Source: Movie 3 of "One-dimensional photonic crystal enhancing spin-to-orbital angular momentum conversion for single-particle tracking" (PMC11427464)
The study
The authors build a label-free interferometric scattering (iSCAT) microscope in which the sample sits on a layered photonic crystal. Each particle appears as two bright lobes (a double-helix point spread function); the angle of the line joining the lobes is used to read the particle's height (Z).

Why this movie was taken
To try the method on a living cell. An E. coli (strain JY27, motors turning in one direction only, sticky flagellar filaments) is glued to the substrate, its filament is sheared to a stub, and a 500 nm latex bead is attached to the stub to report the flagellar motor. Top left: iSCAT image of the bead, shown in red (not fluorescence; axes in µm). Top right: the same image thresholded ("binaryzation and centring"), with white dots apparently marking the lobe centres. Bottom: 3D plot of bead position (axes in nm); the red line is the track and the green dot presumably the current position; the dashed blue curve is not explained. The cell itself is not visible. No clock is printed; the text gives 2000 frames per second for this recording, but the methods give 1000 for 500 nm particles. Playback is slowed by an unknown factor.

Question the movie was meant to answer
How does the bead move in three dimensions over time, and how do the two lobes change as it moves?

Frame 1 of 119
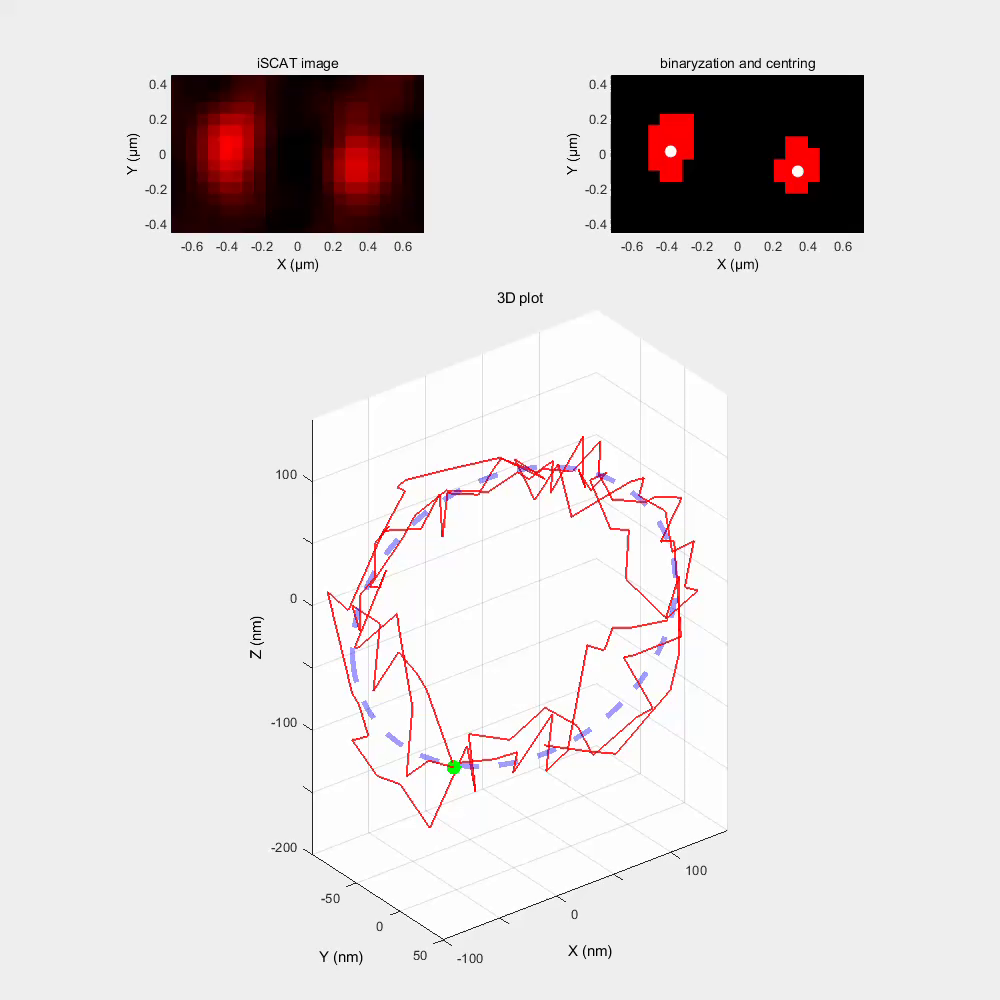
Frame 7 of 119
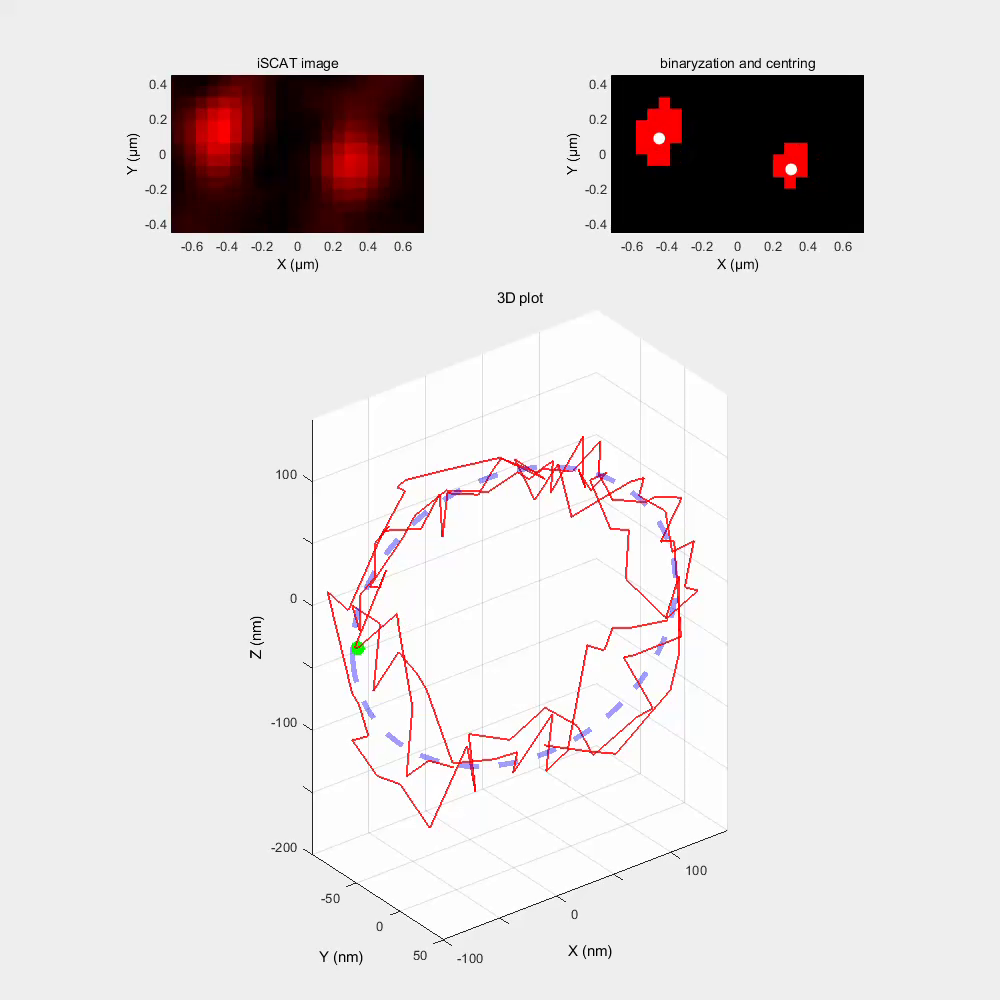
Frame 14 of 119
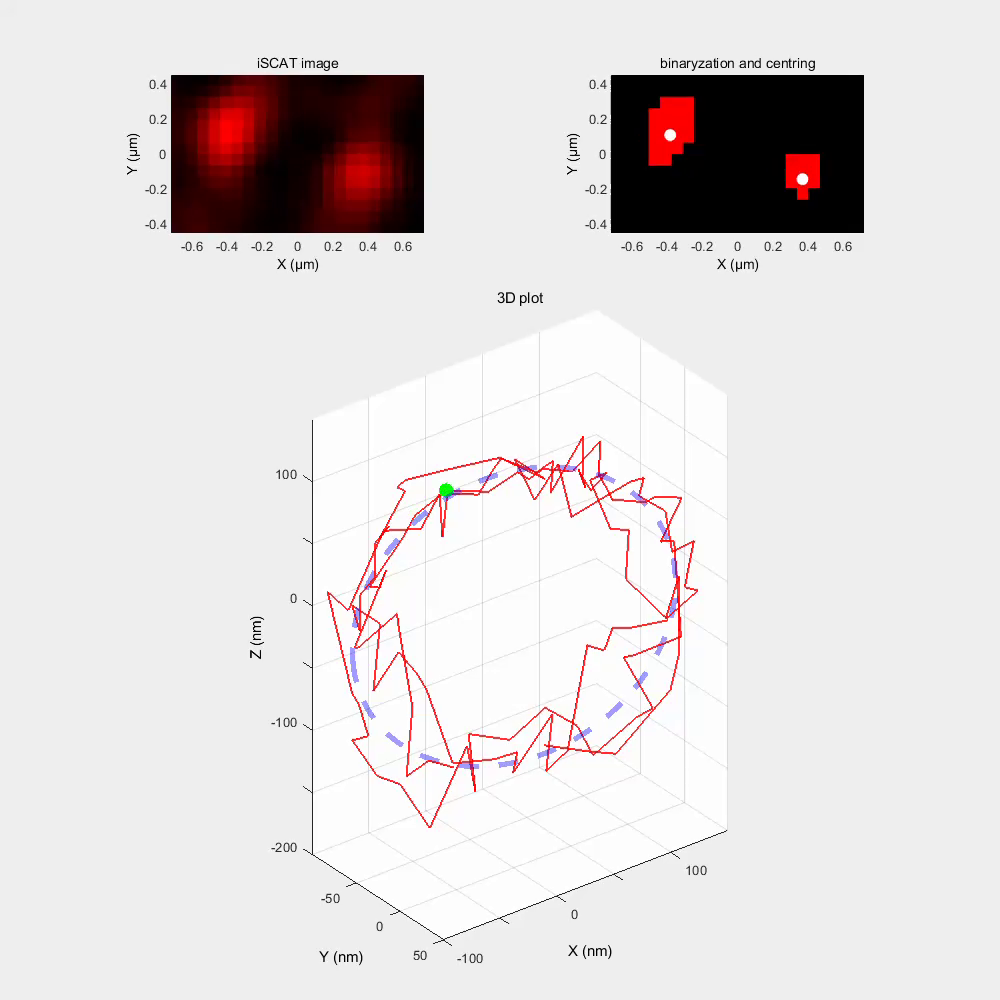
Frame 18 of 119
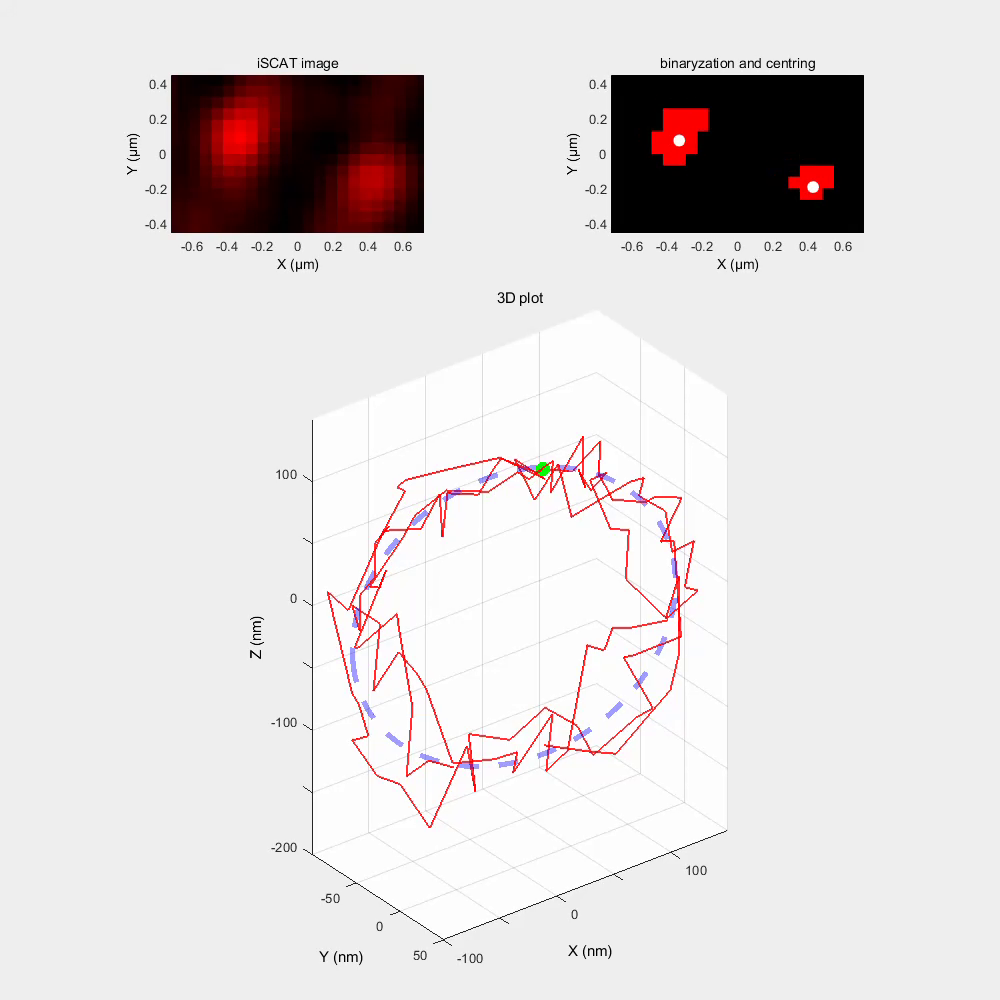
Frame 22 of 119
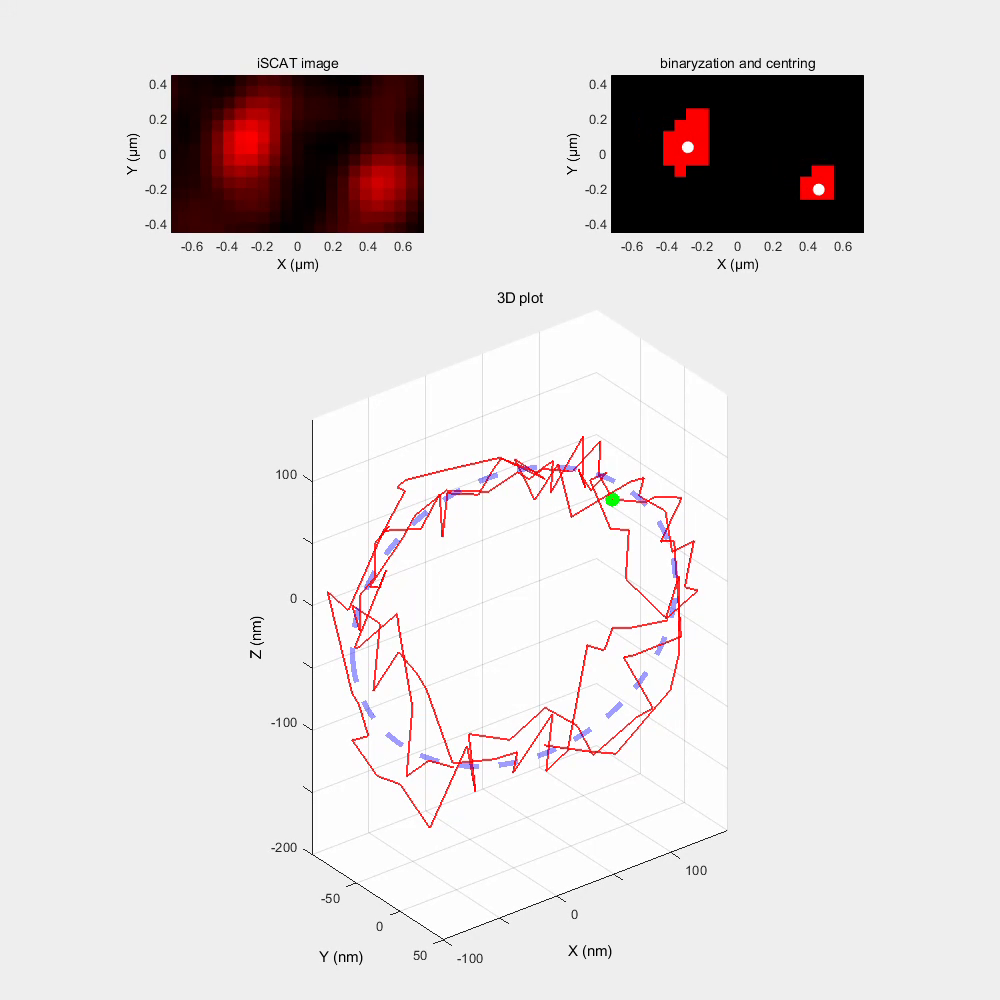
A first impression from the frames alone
The plotted Y axis is inverted relative to the images, which may also explain the Z-sign mismatch. Seen: between similar heights on opposite flanks (frames 48 and 112), the lobe midpoint moves about +0.21 µm in X and -0.1 µm in image Y. Using the plot's own tick spacing, this step fits the dot's screen displacement (about 130 px sideways, almost level) only if plotted Y is minus image Y. Taking Y unflipped predicts less than half the sideways shift and a large upward one. As labelled, X, Y and Z in the plot also form a left-handed frame. Inference: a row-index versus Cartesian flip reverses the apparent sense of lobe rotation. One such flip could therefore also explain why plotted Z rises with the opposite lobe rotation from Movies 1, 2 and 4. If so, the plotted crest is the bead's closest approach to the substrate. The motor's rotation sense cannot be read from this plot. In turn, a one-way motor with a known cell position could serve as a chirality standard to fix the sign of Z.

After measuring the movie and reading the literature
Movie and figure show opposite bead rotation
In one recording of a bead turned by a bacterial motor, the movie labels its sideways (Y) axis opposite to the image and runs height opposite to the paper's own Figure 4e, so movie and figure show the same motion circling in opposite directions; this is a plotting inconsistency, not biology.

What could not be tested comes first. The plotting code, raw coordinates and supplement were not available and the cell is not shown, so the cause of the error and the motor's true sense of turning remain untested. Everything below concerns one recording.

A bead on a flagellar stub reports the motor's turning. In three dimensions its orbit has a handedness, and a wrong sign on height turns the visible orbit backwards. The first reader suspected such a sign problem in Movie 3. It is there.

I measured lobe centres and the green marker in all 119 frames. Plotted Y equals minus image Y in 118 of 119 frames; in the exception, frame 18, the two predictions nearly coincide (36). The fit misses by 1.2 pixels with the flip and 66 without. Plotted height then follows lobe angle almost perfectly (r=-0.9998), moving oppositely in 96 of 96 clear steps. Movies 1, 2 and 4 show the reverse relation (17, 29). Y could be tested in one of those three, Movie 4, and is not flipped there.

The paper's Fig. 4e plots this same recording. At 26 hand-read times its X matches the movie, its Y matches image Y (11 of 11 large values) and its Z has the opposite sign (17 of 17) (14, 18, 36). The orbit makes -2.93 turns in the movie and +2.92 in the figure. Fig. 4c also labels Y opposite to Fig. 4e (15). The passages read do not comment (10, 13, 19, 33).

Several measurements count against a simple single flip. Fig. 4b-d use row-type Y labels with unreversed Z (15, 37). The row-coordinate angle, 6-21 degrees, falls outside the printed calibration (6). Fig. 4e height is stretched 1.17 times and scatters 22 nm about the match, against 8-10 nm for X and Y. So one image-row convention is only somewhat favoured (0.55) over two separate choices (0.40).

Two inferences of the first reader are narrowed. The Y label does not mirror the drawing, because a reversed axis puts points where the image does; height reverses the visible rotation. And the crest cannot be called nearest the substrate: it is Fig. 4e's low point, but the text's "from top to bottom" leaves the direction of +Z unclear (13).

The warning about reading rotation sense stands. JY27 turns only counterclockwise (19), but that is defined looking at the cell from outside, and the corner light does not locate the cell (24). Using such a motor to fix the sign of Z is an untested idea; kinesin tracking already compares handedness across motors (34).

Verdict: a real sign inconsistency, not biology. Radius and period do not depend on it.

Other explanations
1) Two separate choices: Y drawn as rows, Z negated or recomputed independently (for example stage against particle height). Supported by Fig. 4b-d, the calibration range, and the 1.17 rescaling. The text says the particle moves "from top to bottom" while the movie runs Z from -1 to +1, so which way +Z points is unclear (8, 13). Likelihood 0.40.
2) The image panels, not the plot, are upside-down. Mirroring relative to the sample cannot be excluded, but 4e Y follows the image panel in 11 of 11 points and Movie 4 is self-consistent (29, 36). About 0.04 as the cause.
3) Different optics with reversed lobe rotation. Methods give one arrangement, and 4e gives the usual sign for this very recording (19, 36). About 0.01.
4) Measuring error or frame offset: excluded for Y and Z in the movie by the 1.2 px residual and the lag test (12).
5) A real motor reversal: cannot explain two opposite plots of the same times (18, 36).

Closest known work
Nearest: PMC11427464 (source, opened): Fig. 4 plots the same trajectory, with Z opposite to the movie and Y signed both ways. Left as new: only the statement that they conflict.
PMC7876049 (passages opened): 3D prism tracking of kinesin beads; calibrates Z by moving the objective and notes its left-handed tracks agree with other kinesins. Nearest to comparing handedness across motors; no sign error involved.
PMC6534597 (passages opened): 3D tracking of beads on archaella, CW and CCW assigned; no axis conflict in the passages read.
PMC6023239 (passages opened): sperm path chirality by holography.
PMC11544927 (passage opened): iSCAT axial-direction ambiguity from periodic phase, a different cause.
PMC11383999 (abstract opening only): handedness validation in cryoEM, the same general problem.
One search (31) showed no correction to the source paper; open-access index only.

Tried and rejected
Frame offsets -3 to +3: only zero fits. Cell body in image corners (24): upper-right and lower-left equally bright (47 and 48 grey levels), both varying with bead position or angle; inconclusive, small field. First Movie 4 attempts (17, 23) failed from wrong crops, replaced by 29. Fig. 4e could not be digitised automatically (file not in sandbox), so 26 points were read by hand. A quadratic did not improve the 4e Z match (22.5 nm either way; 36), so the scatter is not a simple calibration curve. Not adopted: that the plotted crest is nearest the substrate. The crest is Fig. 4e's low point, but which way +Z points is not established.

